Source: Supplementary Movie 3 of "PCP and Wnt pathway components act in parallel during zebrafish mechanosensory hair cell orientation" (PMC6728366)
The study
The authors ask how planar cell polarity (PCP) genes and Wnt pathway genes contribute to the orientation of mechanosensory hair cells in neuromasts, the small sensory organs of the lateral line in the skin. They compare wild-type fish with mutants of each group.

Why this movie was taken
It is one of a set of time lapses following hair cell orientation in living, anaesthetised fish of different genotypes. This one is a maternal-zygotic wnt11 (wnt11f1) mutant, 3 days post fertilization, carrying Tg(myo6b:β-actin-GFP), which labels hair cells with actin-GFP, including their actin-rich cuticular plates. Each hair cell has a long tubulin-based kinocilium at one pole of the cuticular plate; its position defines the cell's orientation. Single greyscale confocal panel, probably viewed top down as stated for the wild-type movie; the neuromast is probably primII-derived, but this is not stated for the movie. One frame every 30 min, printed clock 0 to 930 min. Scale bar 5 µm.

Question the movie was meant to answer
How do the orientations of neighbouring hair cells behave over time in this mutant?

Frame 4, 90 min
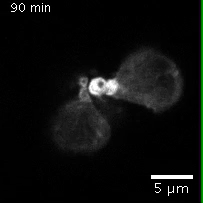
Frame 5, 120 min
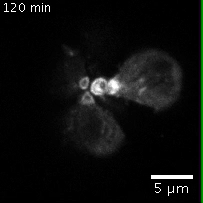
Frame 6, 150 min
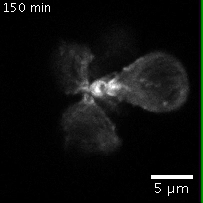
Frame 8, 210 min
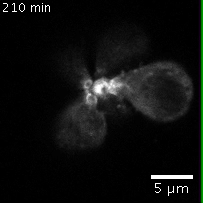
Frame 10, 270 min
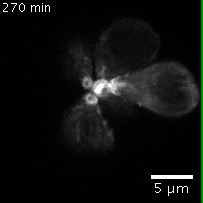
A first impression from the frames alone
The plate of an already polarised hair cell turns by roughly 65°. Seen: a sharp off-centre actin-poor spot moves stepwise around a plate that stays round, and the bright bar opposite turns in the same sense, while the line joining the two plates barely changes. It then holds with only slow creep. Known: mature bundle orientation is usually regarded as stable, though refinement occurs in other hair cell epithelia. Inference: the whole plate and bundle probably rotate as a unit. Without Wnt11f1 the anchoring that should lock a mature axis may be weak, or forces from neighbours may be imbalanced.

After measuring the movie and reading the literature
Young hair cell's polarity turns in wnt11 mutant
In one fish lacking wnt11, one of the first two hair cells of a young sense organ turned its polarity axis by about 75 degrees (50 to 100 depending on method) over two and a half hours, a real event that the source paper already drew and described.

Each hair cell of a lateral line organ has a polarity axis, marked here by an actin-poor spot on the actin-rich plate where the kinocilium is expected. The first reader saw that spot turn in the left cell of the first pair. In the one cell that could be measured, it does.

Tests that could not be done or came out unclear come first. There is no kinocilium label, no z-stack and no second wnt11 movie. The sister's axis could not be read. Wild type is the weak point: one estimator shows the upper first-pair cell moving from about -55° to about -113°, another a smaller turn, both noisy. So this movie set does not show that the turn is specific to the mutant.

What is seen: registering the plate on itself by rotation, without seeding the spot, gives steps of -12, -27, -51, -63 and -75° from frame 4 to frames 5-9, with almost no change from frame 1 to 4 or 11 to 13. Five read-outs agree on direction but range from 50 to 100°, so the reader's 65° is fair. The line joining the sisters moved only 9° in the opposite sense, so the organ did not rotate. A focus artefact is unlikely to be the whole answer, because the axis was unchanged when the optical section altered sharply at frame 12. Tilt at frames 5-7 could contribute.

The interpretation is partly supported. 'Mature' is too strong: the bundle is small at frame 4 and grows afterwards. Rotation as a unit cannot be separated from a kinocilium moving within the plate. A weak anchor and pushing neighbours are untested.

The finding is in the source paper. The text says that in these mutants 'the correct orientation is progressively lost', citing this movie and Fig. 4e, where this cell's kinocilium is drawn moving the same way. Its model assigns the cause to misaligned support cells, with Vangl2 asymmetry intact. Supplementary Fig. 4 quantifies sister exchange and population angles, not single-cell angles. Reorientation after first polarisation is also known in auditory hair cells.

What is left is a time course for one cell: an episode of about 150 min, then stability. My earlier suggestion of a 90 min swing did not survive the second measurement.

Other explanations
1. Kinocilium/basal body moves within the plate while the bundle forms behind it: about 45% within the real-reorientation account. For: the bundle grows over f6-f10; no fiducial mark on the plate. Against: nothing decisive.
2. Whole apex or cell rotates: about 40% within that account. For: the plate pattern registers by rotation with correlations 0.72-0.87 from f4. Against: a moving spot and bundle would also register; cell body not resolved.
3. Optical section or apical tilt produces the change: about 12%. For: around f5-f7 the right plate dims and is seen obliquely; a growing bundle alters the projected dark area. Against: unchanged through the section change at f11-f13.
4. Organ or stage rotation: below 5%; the pair line moved 9° in the opposite sense.
5. Ordinary refinement seen in all genotypes: cannot be excluded as a contributor. Wild-type first-pair cells turn towards each other in Fig. 4d, and my wild-type measurement allows 20-55°. Against: in the mutant the spot crosses the pair line (+43 to -65) rather than settling on it.

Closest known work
Nearest: PMC6728366 (source, opened): same movie, cell and conclusion. Left as new: only the within-cell time course (about 75° over f4-f9, then a hold), for 1 cell.
PMC13245905 (opened, passages): misoriented mouse auditory hair cells reorient extensively after birth without Vangl1/2 or Fzd3/6; cites normal refinement in mouse and chick. Same: orientation can change after first polarisation. Differs: auditory organ, correction rather than loss.
PMC7806267 (opened, passages): Rock and Roll exchange of sister cells in zebrafish neuromasts. Same: live rearrangement. Differs: happens before bundle establishment; here polarity is already visible and the pair does not swap.

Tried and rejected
Automatic circle fit locked on to the bundle or two-plate outline. The seeded tracker on wild type snapped to the gap between plates; the harmonic there ranged from -3 to -94 with spreads up to 59°. f2 rejected (compressed). Seeded spot after about f13 rejected (outside the plate). Right sister's axis rejected (spreads 21-91°). My earlier statement that most of the turn took 90 min is withdrawn: registration gives 51° by f7 and 75° by f9. Duplicate frames excluded over f1-f13. Further searches gave no closer case.

